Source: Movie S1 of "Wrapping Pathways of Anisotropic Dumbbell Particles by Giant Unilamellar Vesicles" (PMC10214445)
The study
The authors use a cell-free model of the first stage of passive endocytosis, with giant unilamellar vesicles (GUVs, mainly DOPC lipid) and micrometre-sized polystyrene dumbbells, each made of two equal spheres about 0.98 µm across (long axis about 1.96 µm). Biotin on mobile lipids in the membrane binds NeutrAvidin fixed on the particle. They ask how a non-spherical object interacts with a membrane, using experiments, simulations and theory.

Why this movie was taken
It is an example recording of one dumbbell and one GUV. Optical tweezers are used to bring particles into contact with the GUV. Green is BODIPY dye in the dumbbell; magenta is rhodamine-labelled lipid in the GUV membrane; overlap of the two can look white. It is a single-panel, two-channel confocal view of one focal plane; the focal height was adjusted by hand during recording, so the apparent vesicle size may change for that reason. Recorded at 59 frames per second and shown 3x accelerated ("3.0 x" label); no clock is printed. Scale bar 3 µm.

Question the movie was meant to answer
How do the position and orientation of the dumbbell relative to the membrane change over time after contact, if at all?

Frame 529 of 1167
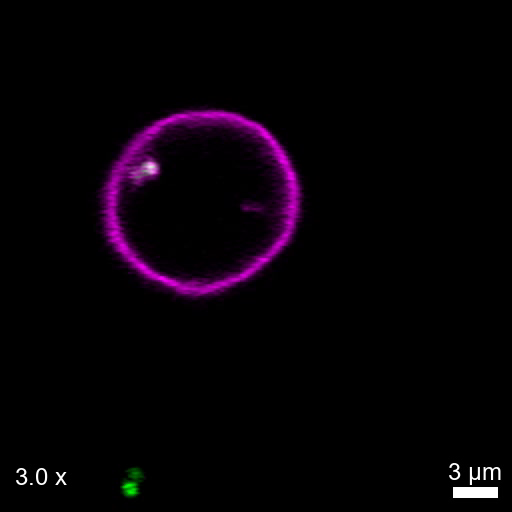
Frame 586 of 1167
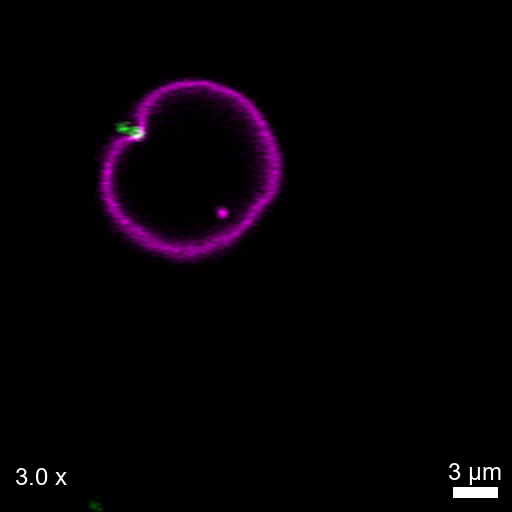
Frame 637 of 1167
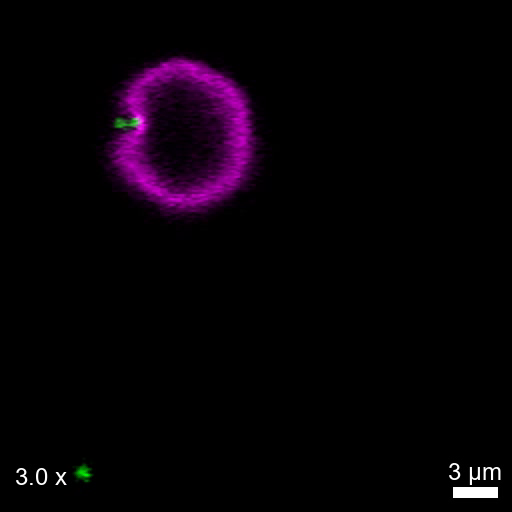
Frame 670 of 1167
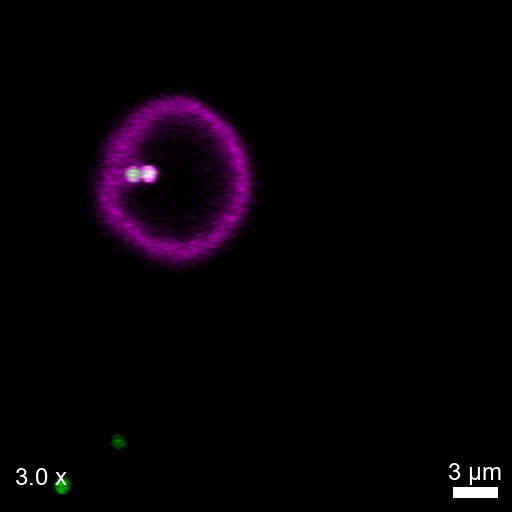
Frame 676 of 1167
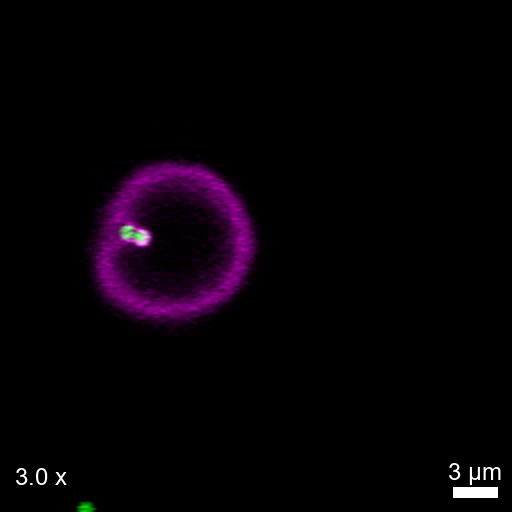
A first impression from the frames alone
A coated lobe lies about 2 µm inside a smooth contour, then the outer lobe is bare again: possible reversible wrapping or a very deep hidden funnel. Seen: at 527-529 the GUV section is about 13 µm wide, so not far from the equator. A rhodamine-coated lobe sits about 2 µm inside a contour that is blurred but not notched, with a faint rhodamine patch between it and the contour. By 560-593 one lobe is bare in a notch. Inference: so near the equator, membrane slope alone explains such a displacement poorly. The particle either sat briefly in a deeper pocket and slipped back, or hung in a funnel whose mouth lay above or below the plane. Note 10 describes a second brief two-lobe view before commitment. Repeated excursions past the waist would point to a shallow, reversible barrier, not a simple stall followed by one crossing. The earlier oblique-section reading remains possible.

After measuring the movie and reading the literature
Bead pair seems swallowed, then half out again
A half-swallowed bead pair twice looked fully inside its vesicle for about a second and then half out again; in a single viewing plane this is more likely the pair tilting and shifting on a sloping, dented membrane than the membrane truly closing and letting go, but the test that would decide could not be run.

What would decide the matter, the height of each lobe relative to the viewing plane, is not recorded in this single-plane movie. Everything below concerns one dumbbell on one vesicle.

A dumbbell swallowed to its waist should stay there or go in. Here, twice before final entry, both lobes look coated and well inside, and about a second later the outer lobe is bare and near the contour. The events peak at 531-533 (outer lobe 1.2-1.3 times ring rhodamine, about 0.9-1.2 µm inside) and 607-609 (1.35-1.38 times, 1.2-1.4 µm inside), and 5 of 47 two-lobe frames meet both criteria. The look is real: after final wrapping 36 of 47 frames meet them, and in the half-wrapped dumbbell of Movie S2 0 of 131 do.

The reasoning attached to it is weaker. The plane is not near the equator. The section radius is 6.0 µm where the vesicle elsewhere reaches 7.07 µm, so the wall slopes by about 30 degrees and later more, and a change of viewing height slides the contour past the particle. Both exits occur as the section shrinks, as that predicts (2 of 2). Rhodamine on the outer lobe is also untrustworthy by itself: S2 reads as coated in 25 of 131 frames.

But focus does not explain the entries. In 0 of 2 does the section grow; in the second, coating doubles while the section shrinks. The coupling to section radius is not specific either, since the accepted crossing shows it too. A simple static funnel model yields too little change. The particle itself must have moved. The ordinary candidate is tilting or drifting in a deep notch with the second lobe leaning on a wall; membrane lines one side of that lobe at 615-617, and Fig. S2 shows such a deep seat. This is inferred, not measured. The other candidate is a true brief closing and reopening, which must get round bonds the authors call essentially irreversible.

The paper does not mention the excursions, and its 1 s averages of filtered frames could hide them. The closest work found reports reversal only with weak binding, changed tension or light.

Verdict: more likely a viewing effect on a moving half-wrapped dumbbell (65%) than a real reversible excursion (30%); a fixed funnel with focus change only is 5%. The first reader's interpretation can be neither supported nor dismissed from this movie.

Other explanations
1. True reversible passage beyond the waist, then return (about 30%).
For: at 607-609 outer depth and rhodamine lie in the range of the later fully wrapped state; 0 of 2 entries fit a plane shift; S2 0 of 131.
Against: both exits coincide with a shrinking section; bonds are described as essentially irreversible, so the membrane closing over the lobe without new bonds would be required; no z-stack.
2. One unchanging funnel, focus change only (about 5%).
For: the two exits. Against: both entries and the model shortfall.
3. Rhodamine noise or bleed-through: unlikely. A green lobe changes about 4-fold in rhodamine within 0.8 s (599: 0.33; 607: 1.35) and the bare outer lobe in 1-494 has medians 0.04-0.25.
4. Splice or another particle: not seen; GUV and dumbbell centres move smoothly across 597-617.

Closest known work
Nearest opened: PMC10214445 (source). Same system, waist barrier, tilt-assisted second-lobe contact, overshoot after crossing; it has no brief entry and return before commitment.
PMC11025115 (opened): rods held by depletion; tip-wrapped rods detach thermally at weak binding, and raised tension returns fully wrapped rods to side-wrapped. Reversible, but by weak bonds or imposed tension.
PMC12636076 (opened at keyword passage): light-driven shallow-deep wrapping reversible, full wrapping not. Driven, vesicle cargo.
PMC9813155 (abstract only): membrane fluctuations in uptake of trapped spheres.
What would remain new, if real: spontaneous return from beyond the waist of a dumbbell with near-irreversible bonds. Not found in 7 searches of open PMC titles and abstracts.

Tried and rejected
- 'Near the equator': rejected.
- Section radius alone as full explanation: rejected, both entries run the wrong way.
- Rhodamine alone as proof of wrapping: rejected, 25 of 131 in S2.
- S2 as proof of a pure artefact: rejected, 0 of 131 on both criteria.
- First forward model: discarded, membrane at the box edge corrupted the ring level. Later ones are uncalibrated; the narrow-funnel cases at a check cannot separate half from full wrapping.
- First S2 measurement: discarded, failed fit; repeated at checks.
- My earlier wording gave S2 depth as a range; -0.11 to +0.18 µm is the 5th-95th percentile, full range -0.18 to +0.30. My earlier 75/20 split was shifted after the entry and S2 counts.

